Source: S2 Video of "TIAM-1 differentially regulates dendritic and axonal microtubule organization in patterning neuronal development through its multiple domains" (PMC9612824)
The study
The authors use mutants and fluorescent markers in PVD, a sensory neuron of living C. elegans with an anterior primary dendrite, a posterior primary dendrite and an axon that runs to the ventral nerve cord. They ask what actin regulators, TIAM-1 in particular, do in axon and dendrite development and in the arrangement of microtubules.

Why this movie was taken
It shows a PVD neuron in the tiam-1(ok772) mutant, a putative null deletion that disrupts all three tiam-1 transcripts; a companion movie (S1 Video) shows wild type. Green is EBP-2::GFP, which marks the growing plus ends of microtubules; moving spots are called comets, and their direction relative to the cell body reports microtubule orientation. Single panel, with the anterior dendrite, posterior dendrite and axon labelled in the frames. Anterior is left, ventral is down. Recorded at 1 frame per second for 2 min. Worms were immobilised with levamisole. No clock or scale bar is visible in the frames.

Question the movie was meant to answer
In the tiam-1 mutant, in which direction do EBP-2 comets move in each dendrite and in the axon, and how many enter the axon?

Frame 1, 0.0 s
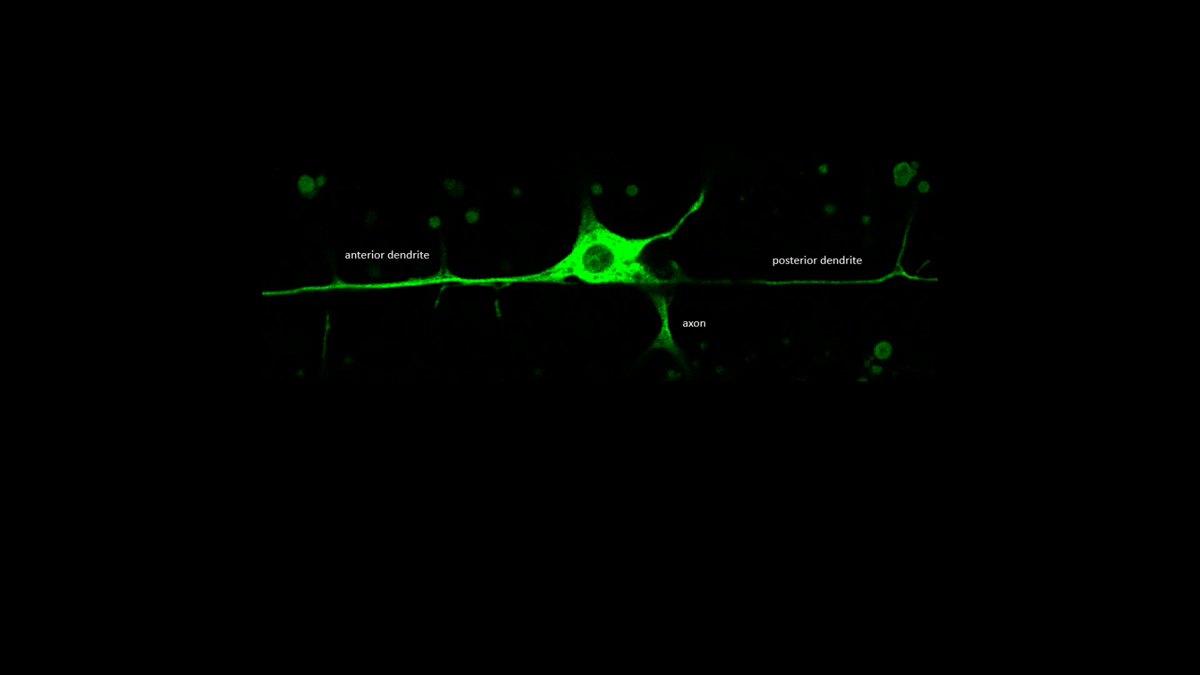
This PVD sensory neuron sends one primary dendrite toward the head, another toward the tail, and an axon ventrally toward the nerve cord. Microtubules are its internal tracks, and their orientation determines which way kinesins and dynein carry cargo. EBP-2 is soluble until it binds a growing plus end, so a comet moving away from the soma reports a plus-end-out microtubule, and one moving toward it reports minus-end-out. In mature wild-type PVD, other work finds minus-end-out microtubules in the anterior dendrite and plus-end-out in the axon and posterior dendrite (PMC9714909). TIAM-1 is a Rac activator, but in PVD dendrites it appears to shape F-actin independently of that activity (PMC6370339). This mutant therefore tests whether an actin regulator also affects microtubule orientation and growth into the axon.

At the start, EBP-2::GFP fills the soma cytoplasm, is lower in the nucleus, and extends into all three neurites, so the reporter reaches each one. Small dark patches in the cytoplasm are probably organelles excluding it. The anterior dendrite is bright with short side branches; the posterior dendrite fades near the soma, probably because it leaves the focal plane. The axon is broad and splays at its visible ventral end, but one neuron can't make that a mutant effect. The bright, partly saturated soma would hide many comets, and a single frame cannot give direction.

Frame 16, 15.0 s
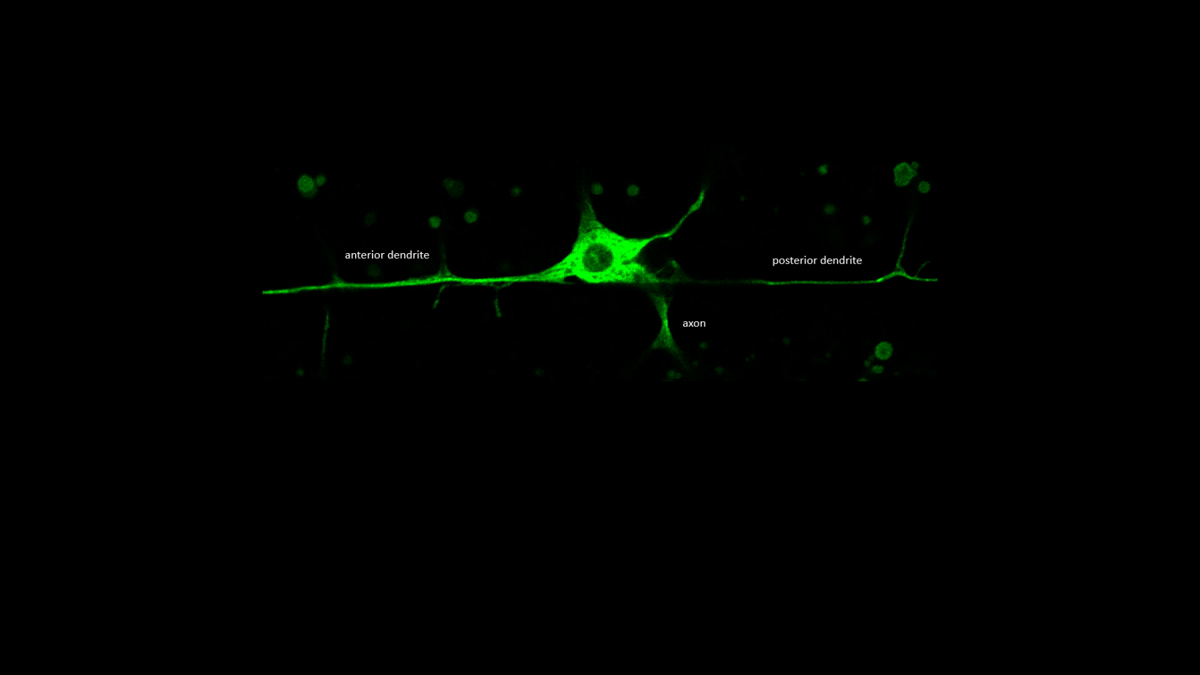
Microtubules are growing in every neurite, and the posterior dendrite already shows both directions. One comet starts beyond the branch point at about 2 s, passes it by about 10 s and is on its soma side by 15 s, so its plus end points toward the soma, opposite to the orientation that predominates in wild type. Nearer the soma, in the dim stretch of the same dendrite, another comet runs outward from 0 to about 13 s on a plus-end-out microtubule. The dendrite is therefore mixed, not wholly reversed.

In the axon, EBP-2 forms a streak dorsal to the narrow part at 10 s and moves ventrally to it by about 14 s, probably a plus-end-out microtubule. It first becomes distinct inside the axon, so I can't count it as entering from the soma.

At the far end of the imaged anterior dendrite, a comet moves toward the soma from 11 to 15 s, the orientation expected in wild type.

At the soma's posterior-ventral edge, a short streak advances outward between 2 and 8 s, a microtubule polymerising away from the cell body though not into the axon. Another streak moves outward in the dorsal process from 11 to 14 s.

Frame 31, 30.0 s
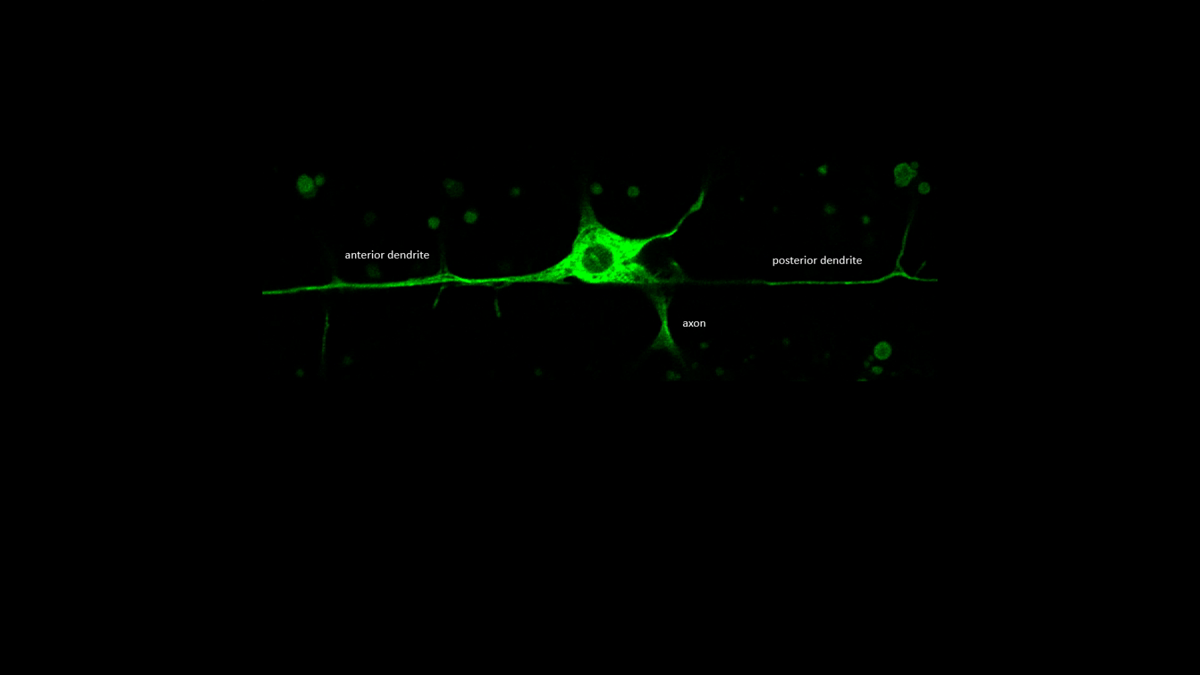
A microtubule in the axon is growing away from the soma. EBP-2 lingers at the narrow part until about 19 s, then a sharp streak runs ventrally along the posterior side from 20 to 24 s and fades by about 26 s. It is probably the plus end that reached the narrow part earlier and paused there. It reports a plus-end-out microtubule, the usual axonal orientation, but I can't trace it back into the soma.

In the posterior dendrite, the soma-directed comet continues past the branch point until about 25 s, then slows sharply without reversing, so this minus-end-out microtubule is still growing.

The anterior dendrite gives clear directions: three comets, between and around its branch points, move toward the soma between about 16 and 30 s, reporting minus-end-out microtubules.

The patch at the curved posterior soma margin more than doubles in brightness at 17 to 19 s and then fades slowly, probably because a plus end arrived there and stalled. Another plus end crosses the dorsal soma anteriorly between 25 and 28 s; by 30 s its curved track follows the cell edge, probably because the cortex deflected it. A spot enters the posterior-dorsal process, moving outward, by 30 s.

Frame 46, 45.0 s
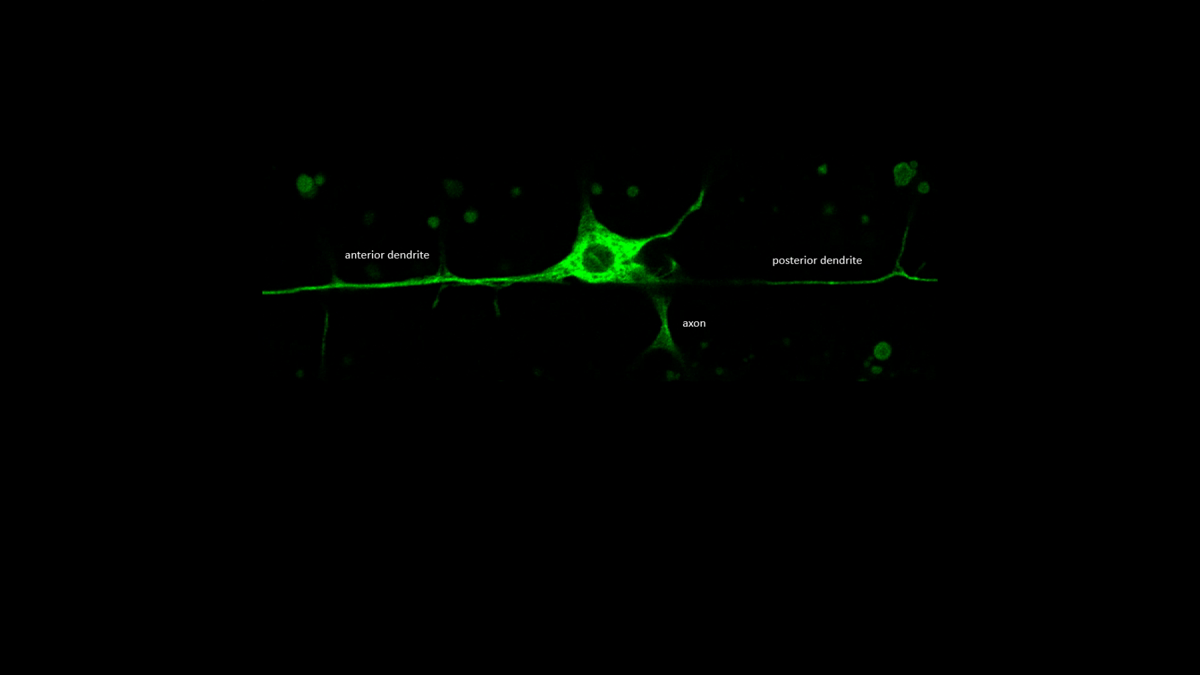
A microtubule is growing out of the soma's posterior-ventral edge, again missing the axon. Its EBP-2 streak appears at the edge by 32 s, advances posteriorly until about 40 s, then bends dorsally along the curved margin and reaches the bright patch there at 40 to 42 s; the patch has dimmed by 45 s. The plus end probably met the cortex and was guided around it; the dimming could be paused growth, catastrophe (a switch to shrinkage) or loss of focus. A second outward streak here shows that this region supports repeated polymerisation, but not that microtubules are being misrouted from the axon.

The anterior dendrite's longest comet passes the branch point nearest the soma, follows the dendrite's ventral side, and nears the soma by 44 s. At least two shorter comets farther out move the same way, so minus-end-out growth is repeated here, as expected in wild type.

In the posterior dendrite, a second comet comes in from the far end at 33 s and moves toward the soma, while the first creeps on in the same direction. Minus-end-out growth here is therefore not a single event. An outward comet climbs the posterior-dorsal process from 30 to 36 s. The axon flickers without a traceable run.

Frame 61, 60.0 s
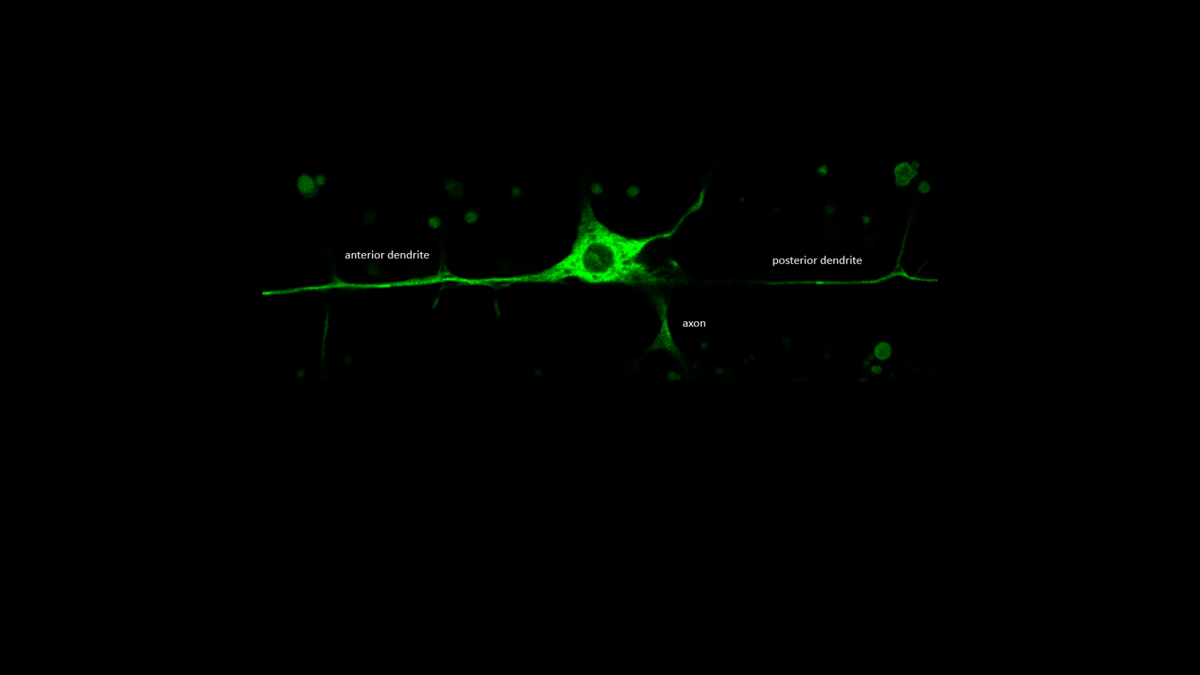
The posterior dendrite keeps adding soma-directed plus ends. The first comet is lost between branch point and soma at about 49 s; the second reaches the branch point by 55 s; and a third starts between branch point and soma at about 56 s, moving toward the soma through 60 s. Several minus-end-out microtubules therefore grow in this dendrite. In its dim stretch near the soma, faint spots drift outward at 44 to 49 s and inward later, too weak to weigh heavily.

The anterior dendrite shows the same soma-directed growth: one comet passes the branch point nearest the soma from 50 s, and the bright spot between branch points at 60 s belongs to another that started at about 55 s.

The axon streak flickers around its narrow part without any run I can trace, so no axonal plus end is identified in this interval.

At the posterior soma margin, EBP-2 stays as a stationary patch that fades slowly after the comet's arrival. A shrinking end should lose EBP-2 within seconds, so plus ends stalled at the cortex over a steady cytoplasmic background would fit.

A bright strand across the nucleus changes shape but does not move off, so it is not a single passing comet. It could be cytoplasm in a nuclear-envelope fold or microtubules overlying the nucleus.

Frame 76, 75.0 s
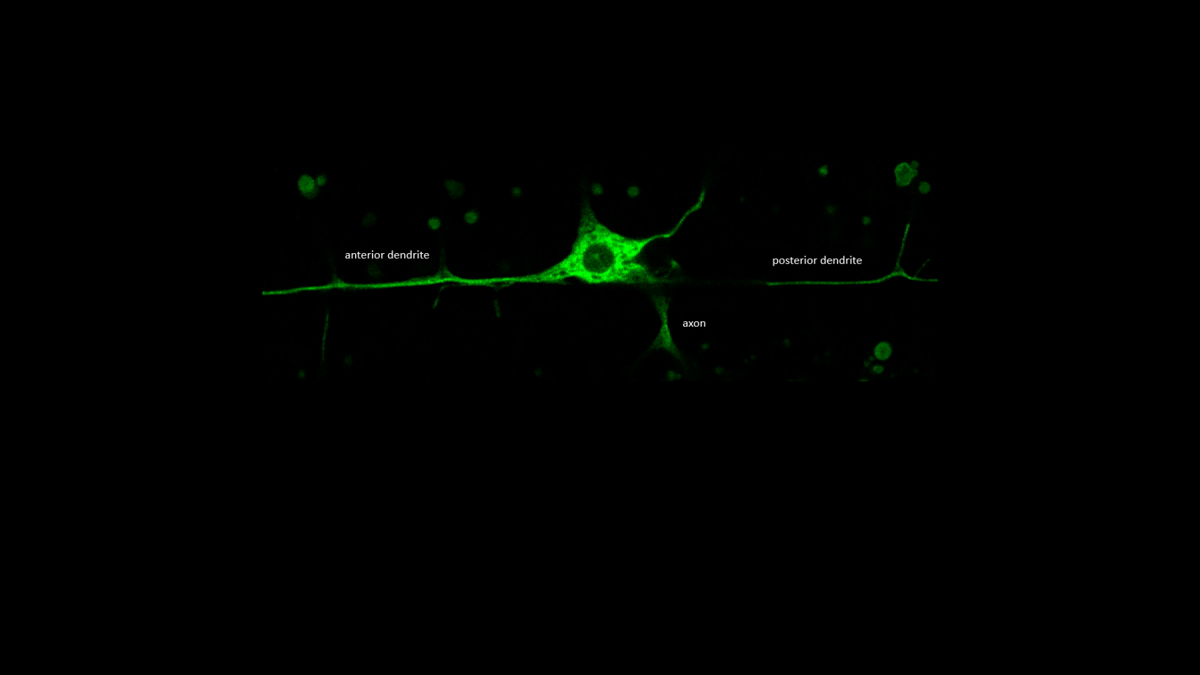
A microtubule is growing outward inside the dorsal side branch of the posterior dendrite, the clearest traceable run so far. EBP-2 brightens just above the branch point at about 67 s, and the comet then climbs steadily, passing mid-branch by 75 s. Its plus end therefore points away from the soma within that branch. A plus end could have turned into the branch from either side of the junction, or the microtubule could have nucleated there; no comet is seen leaving the primary dendrite just before. In earlier work, a microtubule marker in PVD was mainly in axon and primary dendrites, and reached more distal branches in tiam-1 mutants (PMC6370339), but this single run can't show that change.

In the posterior primary dendrite, two comets on the soma side of the branch point both move toward the soma, one until about 67 s and another from 62 s onward. The anterior dendrite's comet also moves toward the soma, reaching the inner branch point by about 75 s.

A comet runs outward along the posterior-dorsal process from 70 to 75 s. The axon's streaks flicker without a traceable run until the very end.

The patch at the posterior soma margin stays in place at a steady level, as static cytoplasm or stalled ends would. The nuclear strand has shrunk to a faint spot, probably a change in a fold or in focus.

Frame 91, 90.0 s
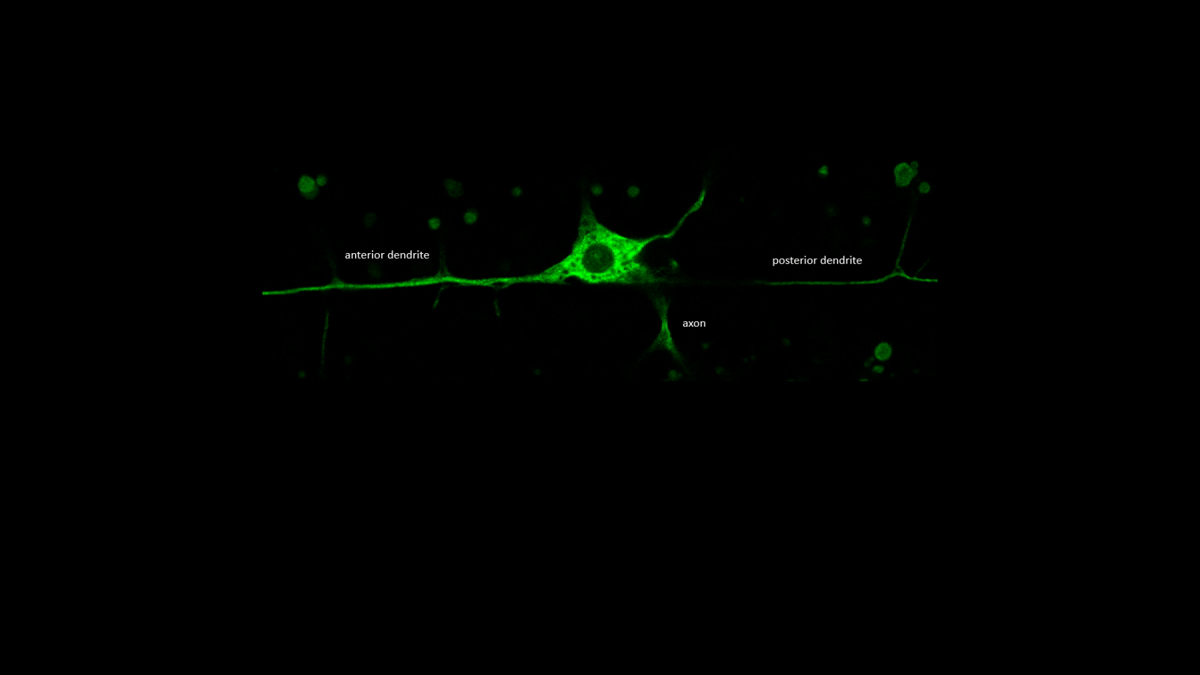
The axon now shows its clearest outward growth, with two comets. The first appears just dorsal to the narrow part at 75 s, passes through it as a sharp streak by 78 s, and runs ventrally along the posterior side into the splayed end by 82 to 85 s. The second, fainter, appears at the most dorsal visible part of the axon at about 80 s and moves ventrally to the narrow part by 88 to 90 s. Both fit plus-end-out axonal microtubules without TIAM-1. Because the second follows while the first is farther ventral, they are separate plus ends. The second may have come from the soma, but the axon's base is too dim to show the crossing.

In the posterior dendrite's dorsal branch, the comet goes on to the distal part of the branch by about 82 s before fading.

In the posterior-dorsal process, EBP-2 enters the swelling from its distal side at 78 to 82 s, and a spot then moves down the shaft toward the soma by 90 s. With the earlier outward run, this process holds both orientations.

The anterior dendrite has one soma-directed comet between its branch points from 77 to 88 s, and a fainter spot nearer the soma moving outward from 80 to 86 s. A new soma-directed comet enters the posterior dendrite's far end at 84 s.

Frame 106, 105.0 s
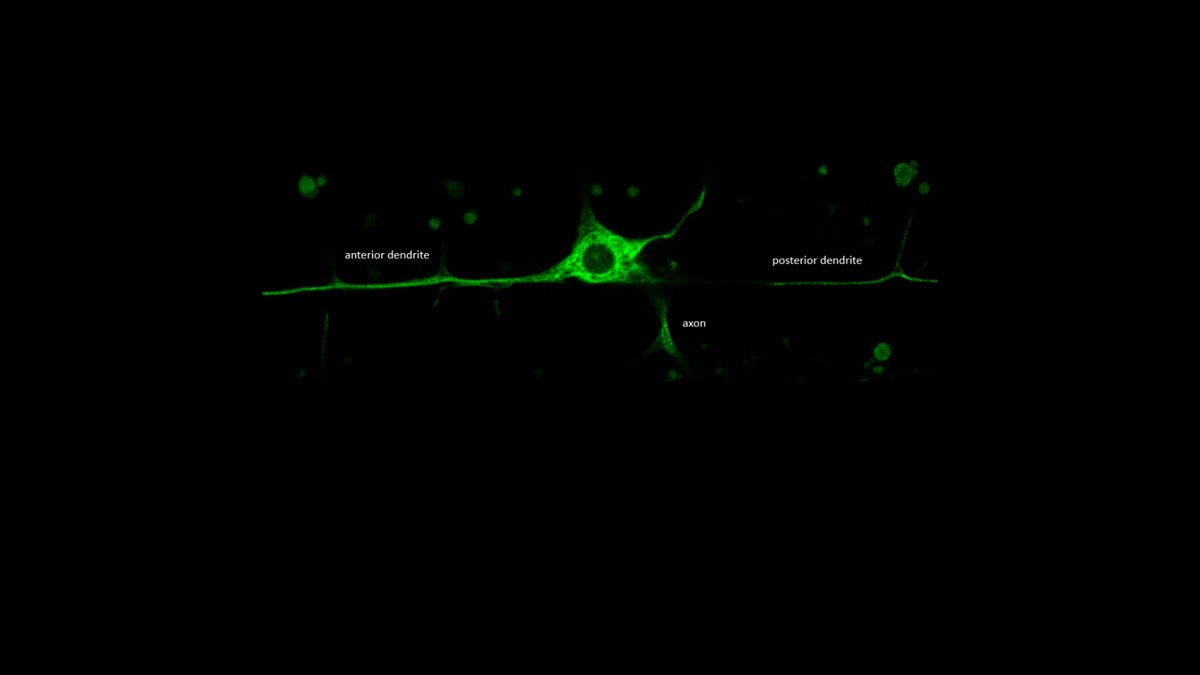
The posterior dendrite again grows minus-end-out microtubules. One comet, between soma and branch point, moves toward the soma from 91 to 101 s. A second, which came in from the far end, approaches the branch point and reaches it at about 102 s, and a third starts nearer the soma at 103 s, though it may continue the first. Soma-directed growth has now recurred throughout the movie in the dendrite around and beyond the label, so these microtubules oppose the usual wild-type orientation. One neuron cannot show that loss of TIAM-1 caused it.

In the axon, EBP-2 sharpens just ventral to the narrow part at 99 s, extends farther ventrally along the anterior side at 102 s and dims by 105 s. This outward run is probably the same plus end that reached the narrow part shortly before 90 s and slowed there. Entry from the soma is still not visible.

In the anterior dendrite, a comet at the far end moves toward the soma until about 102 s. Another starts at the outer branch point at about 91 s and moves away from the soma until 102 s, a clear plus-end-out run. Minus-end-out growth still dominates here, but not exclusively.

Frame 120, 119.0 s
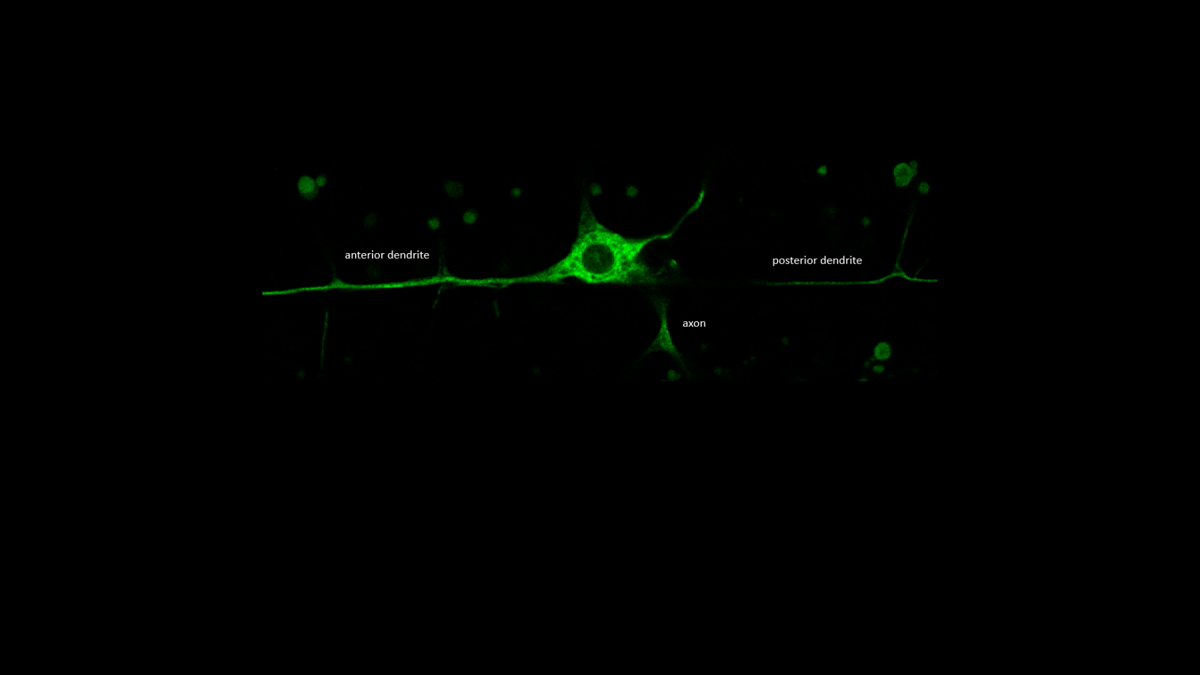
A third microtubule is growing out of the soma's posterior-ventral edge. Its EBP-2 streak appears at the edge by 107 s, advances posteriorly through 110 and 112 s, and bends dorsally along the curved margin by 114 s. The patch there then brightens at 117 s, as the streak fades behind it, and dims by 119 s. This is the third time the patch has flared, after 17 to 19 s and 40 to 42 s, and twice a streak clearly led to it. Plus ends arriving at a cortical dead end probably add to a steady background. Repeated use of this curve suggests guidance by the cortex or existing microtubules.

In the posterior dendrite, the comet that started at 103 s moves toward the soma until it is lost in the dim stretch at about 118 s. In the anterior dendrite, a spot between the branch points starts toward the soma at 115 s. The axon's last plus end fades far into the splayed end by about 113 s, and no new run begins.

Across the movie, traceable runs are outward in the axon, mostly soma-directed in both primary dendrites, and outward in the posterior dendrite only close to the soma. No comet could be followed from soma into axon, but the dim axon base could hide entries.

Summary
This PVD neuron keeps remodelling its microtubules without TIAM-1, and EBP-2 binding to growing plus ends reveals their orientation. In the axon, plus ends grew away from the soma at 10–15 s and 20–24 s (probably one microtubule pausing at the narrow part), at 75–85 s, and at 80–90 s and 99–105 s (probably another that slowed there). This fits plus-end-out microtubules. In the posterior primary dendrite, at least six comets moved toward the soma, spread over the whole movie, opposite to the usual wild-type orientation; one clear comet ran outward near the soma at 0–13 s. One outward run climbed its dorsal side branch at 67–82 s. In the anterior dendrite, about ten comets moved toward the soma, as in wild type, and two, one of them faint, moved outward at 80–86 and 91–102 s. Plus ends also left the posterior-ventral soma edge at 2–8, 32–42 and 107–117 s; the last two bent along the margin, probably guided by cortex or existing microtubules. The neuron's shape barely changed, so this was polymerisation within established neurites. EBP-2::GFP dimmed in the soma by about a third, probably through bleaching, so late comets are easier to miss.

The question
The movie answers direction well and axon entry poorly. All traceable axonal comets move away from the soma: five runs, perhaps only three microtubules. Posterior primary dendrite comets move mostly toward the soma, so many of its microtubules are minus-end-out. Anterior comets also move mostly toward the soma. In the companion wild-type movie, anterior comets likewise move toward the soma, but the main posterior comets run outward, so the posterior dendrite is where these two neurons differ most. I could follow no comet from the mutant soma into its axon, so my entry count is zero confirmed; the axon's base is too dim for that to mean none. In the wild-type movie, one comet can be followed past the junction into the axon, but there the whole path is in view. One neuron of each genotype cannot show that TIAM-1 loss caused the difference.

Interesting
1. Axonal plus ends seem to slow at the narrow part. The run from 10 s reaches it, lingers until about 19 s and then moves on quickly, and the run from 80 s probably does the same until 99 s. Crowding, a change in the surrounding actin, or a new microtubule starting there would all fit. The slowing is fairly secure only if each pair of runs is one microtubule. Faster volumetric imaging with microtubule, actin and minus-end (PTRN-1) markers would separate these.

2. Plus ends leaving the posterior-ventral soma repeatedly miss the axon, and two follow the same curved margin to a persistent EBP-2 patch, which flared at 17–19, 40–42 and 117 s. Cortex or existing microtubules may guide them. I am fairly sure of the path, but not that it diverts microtubules from the axon. Imaging actin and microtubules together in wild type and mutant would test both.

3. The posterior dendrite's side branch carried an outward comet, while its primary dendrite carried soma-directed ones. Plus ends may turn into the branch, or microtubules may nucleate at the junction. Earlier work found a microtubule marker in more distal PVD branches in tiam-1 mutants (PMC6370339), which this would fit. The outward run is clear, but it is only one. Fast imaging of many branch points with a nucleation marker could locate its origin.

